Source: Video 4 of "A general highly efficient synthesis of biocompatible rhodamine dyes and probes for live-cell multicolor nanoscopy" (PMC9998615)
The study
The authors synthesise fluorescent rhodamine dyes (4-carboxy isomers) of many colours, attach them to molecules that bind particular cell structures, and test the resulting probes in living cells and tissues.

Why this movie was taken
It is one of several four-colour time-lapse tests of the probes used together. Living human U-2 OS cells expressing vimentin fused to HaloTag were stained with four probes. Panels, left to right: colour merge; 4-700SiR-TPP, 100 nM (mitochondria); 4-625CP-Halo, 100 nM (vimentin; one supplementary list calls this dye 4-642CP); 4-DAllR-CTX, 30 nM (microtubules); 4-505R-Hoechst, 1000 nM (DNA, nucleus). Single channels are grey. The merge colours are not stated; by comparison with the grey panels, mitochondria look magenta and the nucleus blue, while which of green and white is vimentin or tubulin is unsure. Acquired on an Abberior Facility Line microscope, two channels at a time in two line steps, 3 s per frame, 200 frames; printed clock 00:00 to 09:57 min. Field about 50 × 50 µm; scale bar 10 µm.

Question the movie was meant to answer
How do mitochondria, vimentin and microtubules behave relative to one another over about ten minutes, and how does the signal in each channel behave during imaging?

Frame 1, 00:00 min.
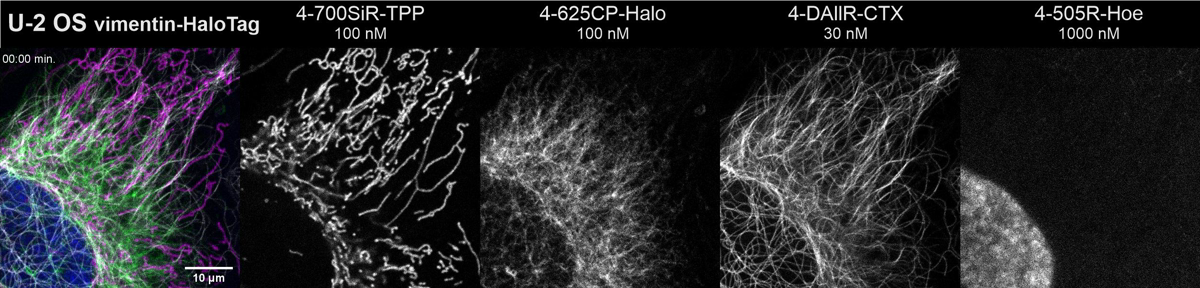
This U-2 OS cell is in interphase, its intact nucleus surrounded by three interwoven systems. Microtubules are tracks for kinesin and dynein, which in other cells carry mitochondria and pull on vimentin filaments; vimentin forms a tougher, slower-remodelling network that cushions the nucleus and can anchor organelles. Mitochondria make ATP and constantly move, fuse and divide.

Here microtubules arch over the nucleus, gather along its edge and fan out toward the periphery. Vimentin forms a dense mesh around the nucleus that thins outward, so the outer cytoplasm has microtubules and mitochondria but little vimentin. Mitochondria there are long, separate threads, many running parallel to the microtubules, which suggests they are laid out along those tracks; nearer the nucleus they are shorter and more crowded. Their sharp labelling by a TPP cation, which accumulates according to membrane potential, suggests they are polarised, and the unfragmented threads argue against severe stress. Chromatin is patchy but not condensed for mitosis.

The movie will test which elements move together. Two cautions apply: CTX is a taxane and may dampen microtubule growth and shrinkage, and fading could mean bleaching, probe loss or, for TPP, depolarisation. The HaloTag bond is covalent, so vimentin label cannot readily exchange. One frame cannot show motion.

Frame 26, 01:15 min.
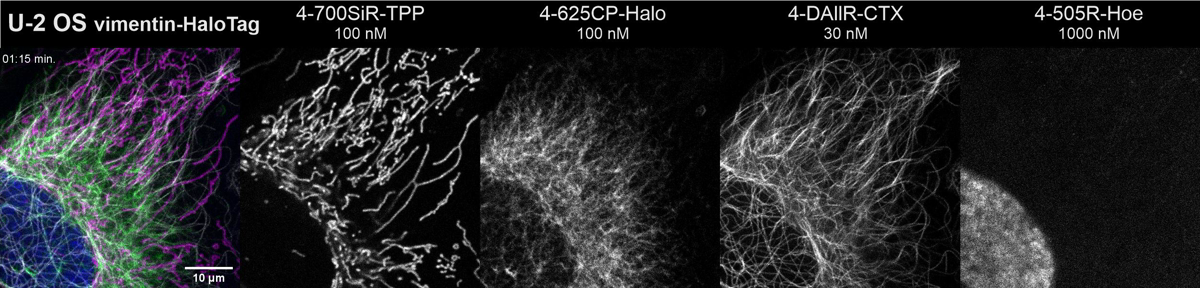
Over 75 seconds, the microtubules bend, slide and regroup while the vimentin mesh holds its overall shape. The bundle along the nuclear edge broadens and loosens into separate strands, although many long arrays remain recognisable. Motors pulling on crosslinked, flexible microtubules probably drive this: a taxane can slow growth and shrinkage at microtubule ends, yet polymers can still be pushed and buckled. The nucleus barely moves, so whole-cell drift does not explain it.

The clearest mitochondrial event is a division. One long peripheral thread breaks between about 00:27 and 00:36, and the new end of its inner part draws back about 5 µm by 01:15, so the pieces part rather than merely cross. Nearby, a hooked thread straightens. In the patch toward the lower periphery, already made of short pieces at the start, one piece rounds into a small ring by about 00:36 and another ring forms by 01:15; in other cells, rings can accompany oxidative stress, including from light. This slightly weakens the earlier argument against stress, but TPP signal stays strong, giving no sign of general depolarisation. Vimentin filaments shift within the mesh without its territory clearly spreading or retracting, consistent with a slower scaffold.

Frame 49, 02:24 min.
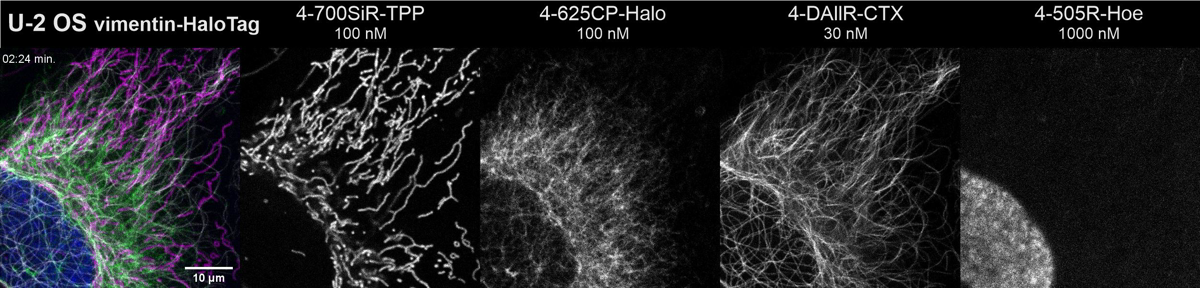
Mitochondria divide, join and send out new tubules within an otherwise persistent network. In the outer cytoplasm, a large loop of mitochondrial thread opens into an arc within about 25 seconds. A straight outer thread then divides cleanly at about 01:27: a gap appears, widens, and is still open at 02:24, which marks fission rather than overlap. The larger piece later sprouts a short side branch. Elsewhere, a thin tubule grows from one mitochondrion at about 01:57 and reaches a neighbour by 02:06, forming an arch that persists. In other mammalian cells, kinesin KIF5B pulls out such tubules along microtubules and their fusion builds the network (PMC7478960); that is the likely cause here, though overlap cannot prove membrane fusion. A three-way branch survives while its junction shifts, so some connections outlast the local movement.

Strong TPP signal makes general depolarisation unlikely, but the rings persist and short pieces remain, so mild stress is not excluded. Microtubules keep bending and regrouping, while the vimentin mesh rearranges in fine detail but holds its territory around a nearly stationary nucleus. Mitochondria thus remodel faster than the vimentin scaffold, though direct transport along individual microtubules is not resolved here.

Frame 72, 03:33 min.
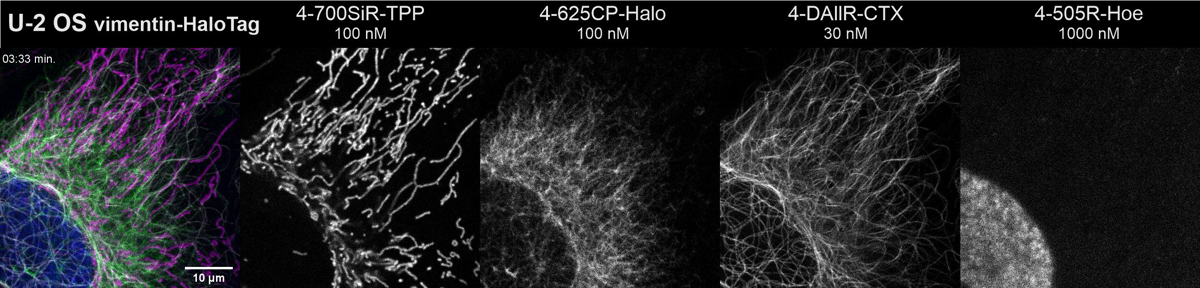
The microtubule array keeps being reshaped by force. Strands along the upper nuclear edge draw together again into a bundle narrower and brighter than at 01:15, reversing the earlier loosening. Sliding by dynein or kinesin, with crosslinkers holding neighbours together, probably causes this; new growth is a weaker explanation under a taxane, though strands moving into focus could contribute. The nuclear outline stays nearly fixed, so the bundle moves relative to the nucleus rather than with it.

Mitochondria exchange parts. Near the upper margin, a thin tubule lengthens inward by about 5 µm in roughly 6 seconds, reaches the inner network by about 02:48, and by 03:03 is free of its original attachment, so a segment appears to pass from one mitochondrion to another. Kinesin or dynein pulling, then fusion and fission, would explain this; contact alone could mimic the joining. Farther out, the small branched mitochondrion loses its tip at about 03:06, while the long branched one persists. TPP signal remains strong, so broad depolarisation still looks unlikely, but outer mitochondria are now in more separate pieces than at the start. Vimentin rearranges finely without vacating its perinuclear territory. Filaments and microtubules shift partly together, so the two networks seem partly coupled rather than independent.

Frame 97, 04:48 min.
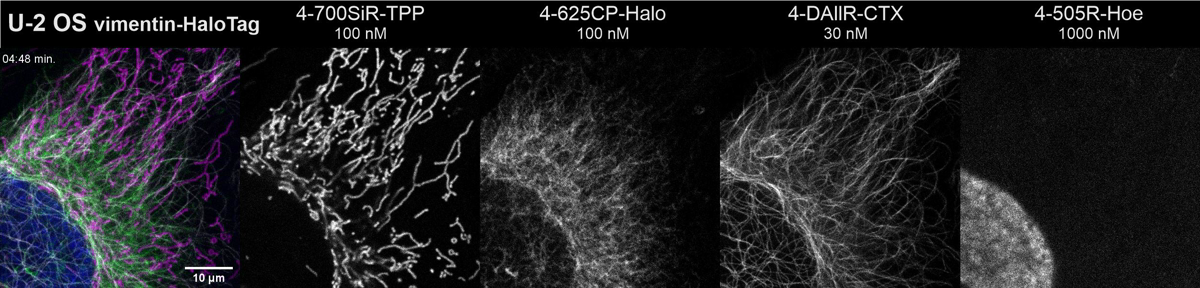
The peripheral mitochondria rewire by making contacts as well as by moving. A small branched neighbour straightens one arm toward the long branched mitochondrion beyond the dense vimentin, whose thread bends to meet it; they touch at about 04:18 and are still joined at 04:48 at a three-way junction. A second contact follows within one mitochondrion: its free hooked arm swings against its own main thread at 04:24–04:27 and closes a loop that also lasts to 04:48. Fusion by mitofusins and OPA1 is a plausible cause, but overlap or tethering would look the same without evidence of mixed contents. Nearby long threads keep their alignment.

Strong TPP signal again argues against broad depolarisation. Microtubules along the curved nuclear edge remain drawn into a tight bundle, as compact as at 03:33, so the forces that gathered them persist over more than a minute. Vimentin keeps its territory around a nearly stationary nucleus, but its signal has fallen by about a fifth and the microtubule signal by more than a quarter since the start, while TPP and DNA change little. With filaments still in place, bleaching is the likeliest cause, though taxane probe could also be lost.

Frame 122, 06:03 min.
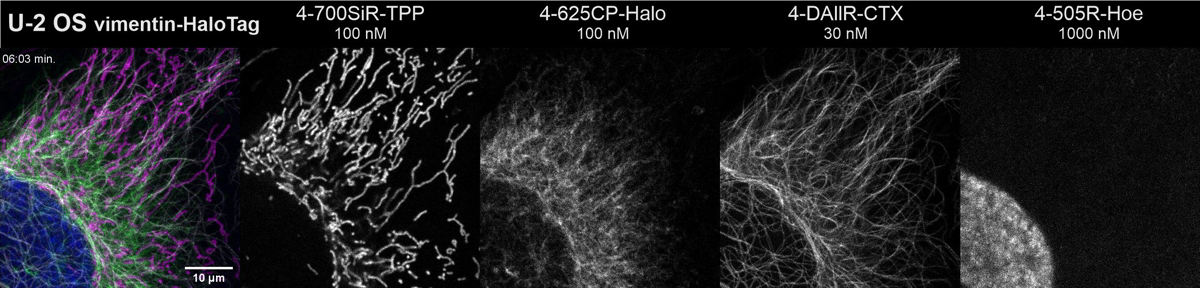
Mitochondria show which of their contacts last. In the long branched mitochondrion, the loop closed in the previous interval reopens by about 05:09 as its arm comes free, so that contact was temporary or was cut again; the junction with the small neighbour holds to 06:03, making true fusion likelier there. At 05:03, between one frame and the next, a thin tubule about 5 µm long appears from the top of the same loop. Over the following minute it shortens, kinks and swings round to point toward the cell margin. In other cells, KIF5B pulls out such fast tubules along microtubules (PMC7478960), although a tube swinging into focus could contribute. Closer to the dense vimentin, a curled, U-shaped mitochondrion opens after 05:00 and by about 05:50 lies in line with other pieces, forming a long oblique strand.

TPP signal stays strong, so remodelling continues without signs of broad depolarisation. The bundle at the nuclear edge now begins to splay beside a fixed nucleus, probably as motor forces shift. Vimentin holds its territory but is about a quarter dimmer than at the start; with a covalent label and an unchanged mesh, bleaching is likelier than filament loss. Microtubule signal, after its earlier fall, is now nearly level.

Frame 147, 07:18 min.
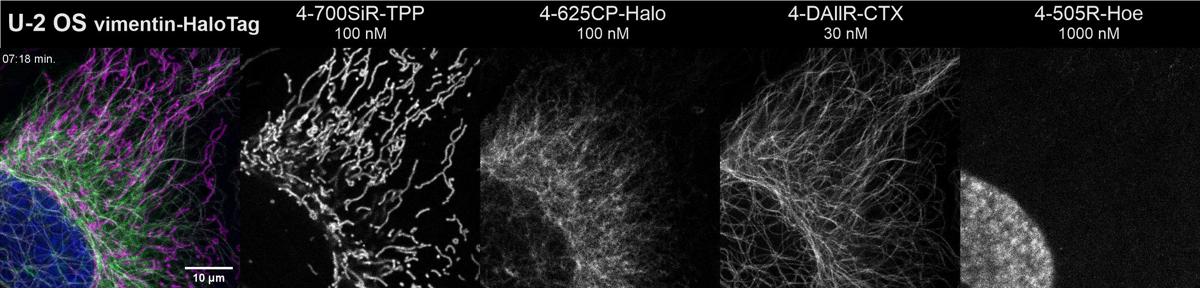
Mitochondria near the upper cell margin join into a more connected network while those in the crowded zone coil. A short thread that lies apart at 06:27 bends into an arch; its inner end meets a neighbouring thread by about 06:54, and by 07:06 its outer end reaches a longer one. Both contacts persist to 07:18. Motor pulling probably brings the ends together; fusion could then join them, although tethering or overlap could look the same.

Deeper in, short pieces curl into compact loops, one becoming a distinct ring by 07:18, and a small knot forms on a long outer thread. Slack, flexible mitochondria pushed by moving microtubules could coil like this. Mild light stress remains possible, but long threads and strong TPP signal argue against general depolarisation.

The microtubule bundle along the nuclear edge spreads into more separate strands, while the nucleus stays put. Vimentin keeps its territory, so the scaffold again changes less than the organelles within it.

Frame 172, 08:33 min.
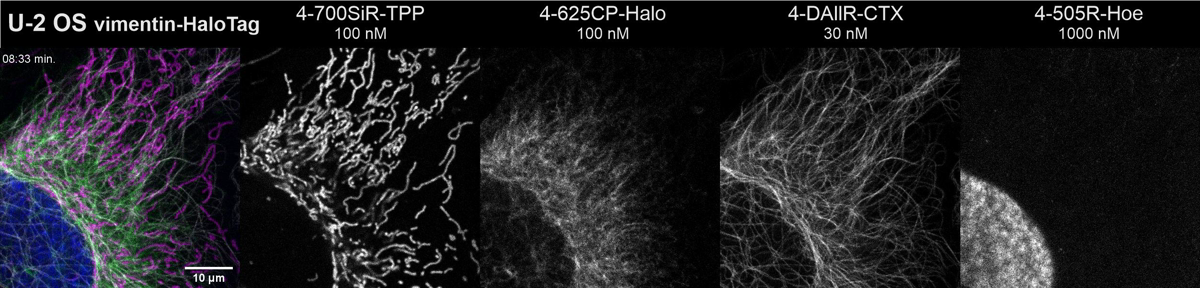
A local group of mitochondria suddenly loses TPP signal and then slowly regains it, the clearest sign so far of a brief, confined loss of membrane potential. Between 07:30 and 07:33, threads below the crowded cluster dim together while a faint haze spreads around them; along one thread the signal falls by nearly 80% by 07:36. The thread does not collapse: it keeps its path, then brightens steadily to about 70% of its earlier level by 08:33. Nearby pieces stay bright and become compact, perhaps taking up released dye. Separate threads within a few micrometres keep their signal, and neither vimentin nor microtubules change there, which argues against a focus change. Electrically connected mitochondria opening a permeability pore would fit; light on an accumulated cationic dye can trigger this in other cells, as can calcium. Swelling may accompany it, but nothing here reports calcium or pore opening.

Farther out, the long branched mitochondrion divides at about 08:09: the neck between its outer loop and inner arms breaks, and the gap remains at 08:33. A bright bead also leaves its side branch. A short hooked mitochondrion curls into a small ring with a tail. Microtubules keep shifting beside the stationary nucleus.

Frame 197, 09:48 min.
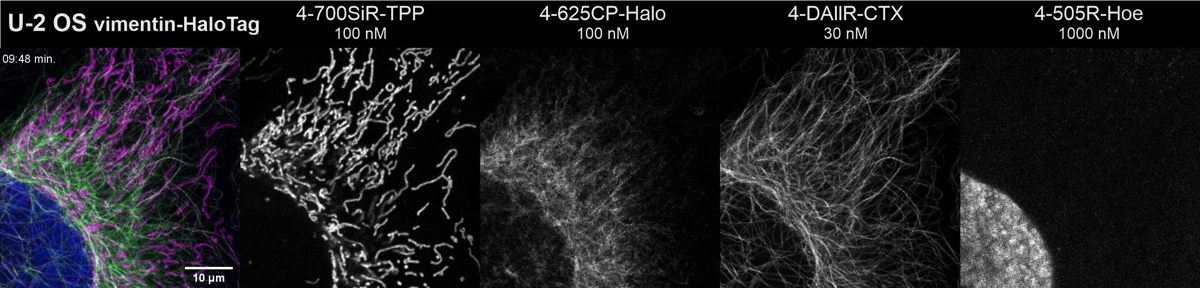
Individual mitochondria keep changing topology while the surrounding scaffold changes little. The outer ring stretches into a narrow loop by 08:57, rounds up again with its tail by 09:12, and by about 09:33 is an isolated closed ring. Fission of the tail would explain this, although the tail may have been only touching. The crowded-zone ring instead becomes a compact clump by 09:12, yet a small ring toward the lower periphery has lasted since the first minute, so rings range from brief shapes to stable forms.

The two halves of the divided long mitochondrion stay apart, which confirms fission: the outer piece narrows its loop and extends its tail toward the margin, while the inner piece bends into a hairpin. Near the upper margin, a dim side thread sharpens and lengthens by 09:36, partly perhaps by rising into focus. Two parallel threads meet at their inner ends by 09:48, too recently to tell fusion from contact. Outer mitochondria now form clearly more, shorter pieces than at the start at nearly the same total length, so fission has outpaced fusion. TPP signal stays strong overall.

Microtubules still bend beside a fixed nucleus, while vimentin keeps its territory. Both have lost about a third of their signal since the start.

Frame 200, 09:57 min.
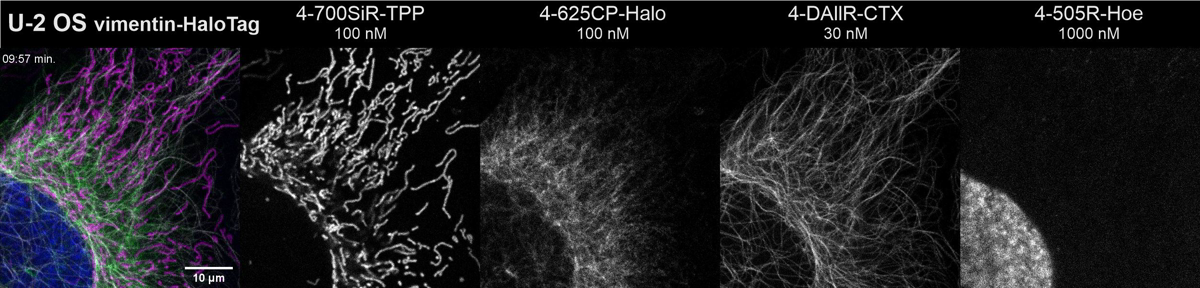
The system does not visibly change course in these last nine seconds. The inner part of the divided mitochondrion keeps its branches and the outer part keeps its loop and tail, still separate; the small outer ring is still recognisable, and the crowded mitochondria shift only slightly. Remodelling therefore comes in local bursts separated by quieter spells, probably as motor pulling, fission and fusion vary from place to place. This interval is too short to show whether the latest end-to-end contact is fusion.

Microtubules keep their paths over and beside the nucleus with only slight flexing, and vimentin holds its mesh, so neither network is being dismantled as the movie ends. TPP signal remains strong, arguing against widespread depolarisation despite the one local episode, and the vimentin, microtubule and DNA labels remain readable. Over the whole movie, mitochondria remodel most and end more divided, microtubules flex and vimentin holds its territory. However, without unstained or unlit controls, the movie cannot show that the taxane probe or light left these dynamics unaltered.

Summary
This interphase U-2 OS cell organises its cytoplasm with two filament systems. Microtubules serve as tracks and carry motor forces, while vimentin forms a slower perinuclear scaffold. Far from the nucleus, mitochondria run mostly parallel to the microtubules, typically within about 15°. The microtubule bundle at the nuclear edge loosened by 01:15, tightened by 03:33, stayed tight at 04:48 and splayed from about 05:06 to 07:18, beside a nearly stationary nucleus. Sliding by motors probably drove this.

Mitochondria changed fastest. Threads divided near 00:30, 01:27 and 08:09, and these gaps stayed open. Thin tubules shot out, as at 05:03. Of two contacts made at 04:18–04:27, one lasted and one reopened by 05:09. At 07:33 a local group abruptly lost TPP signal and slowly regained most of it. Motor pulling, fission and fusion are plausible causes, but overlap or tethering could mimic fusion. Outer mitochondria ended in about 40% more, shorter pieces at nearly the same total length, so fission outpaced fusion, although many remained thread-like.

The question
The movie answers this partly. Beyond the nucleus, the mitochondrial pattern loses half its similarity in about 100 s, microtubules in about 190 s and vimentin in about 6 min. The three systems nevertheless share some local movement, most clearly vimentin with microtubules, and both filament networks creep inward by roughly 0.5–1 µm. This fits partial mechanical coupling. Alignment supports guidance by microtubules, but neither transport along single filaments nor anchoring by vimentin was shown.

As displayed, TPP signal on mitochondria and DNA signal in the nucleus end within a few per cent of their start. Vimentin falls steadily, by about a third at 09:57. Microtubule signal falls by more than a quarter by 04:48, then nearly levels off. Bleaching is likely for covalently labelled vimentin; the microtubule plateau might reflect exchange of the non-covalent taxane probe, a guess. Unlit controls are needed to separate effects of light and taxane.

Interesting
First, connected mitochondria lost TPP signal within 3–6 s from 07:33. One thread fell by nearly 80% without changing its path and recovered to about 70% by 08:33, while close neighbours and vimentin were unaffected. I am fairly sure this is a local potential loss, unsure of its trigger. Imaging potential and calcium together, at several light doses and with cyclosporin A to block the permeability pore, would test it.

Second, mitochondria became more divided over ten minutes. I am fairly sure of the trend, unsure of the cause. In the companion movies, the number of pieces also rose in a fibroblast but not in an endothelial cell, so it is not universal; light, probes or cell type may explain it. Comparing sparse with continuous imaging, with and without taxane, would test this. Vimentin may also matter: mitochondria move more in vimentin-null fibroblasts (PMC4610213), and here they are shorter and more crowded within dense vimentin, although crowding alone could explain that.

Third, microtubules over the nucleus faded by about 40%, the bundle along its edge by under 30%. Strands may move aside under motor force, or simply leave focus. I am confident of the difference and unsure of redistribution. Volumetric imaging of endogenously tagged tubulin without taxane, with dynein or kinesin-1 inhibited, would separate these.

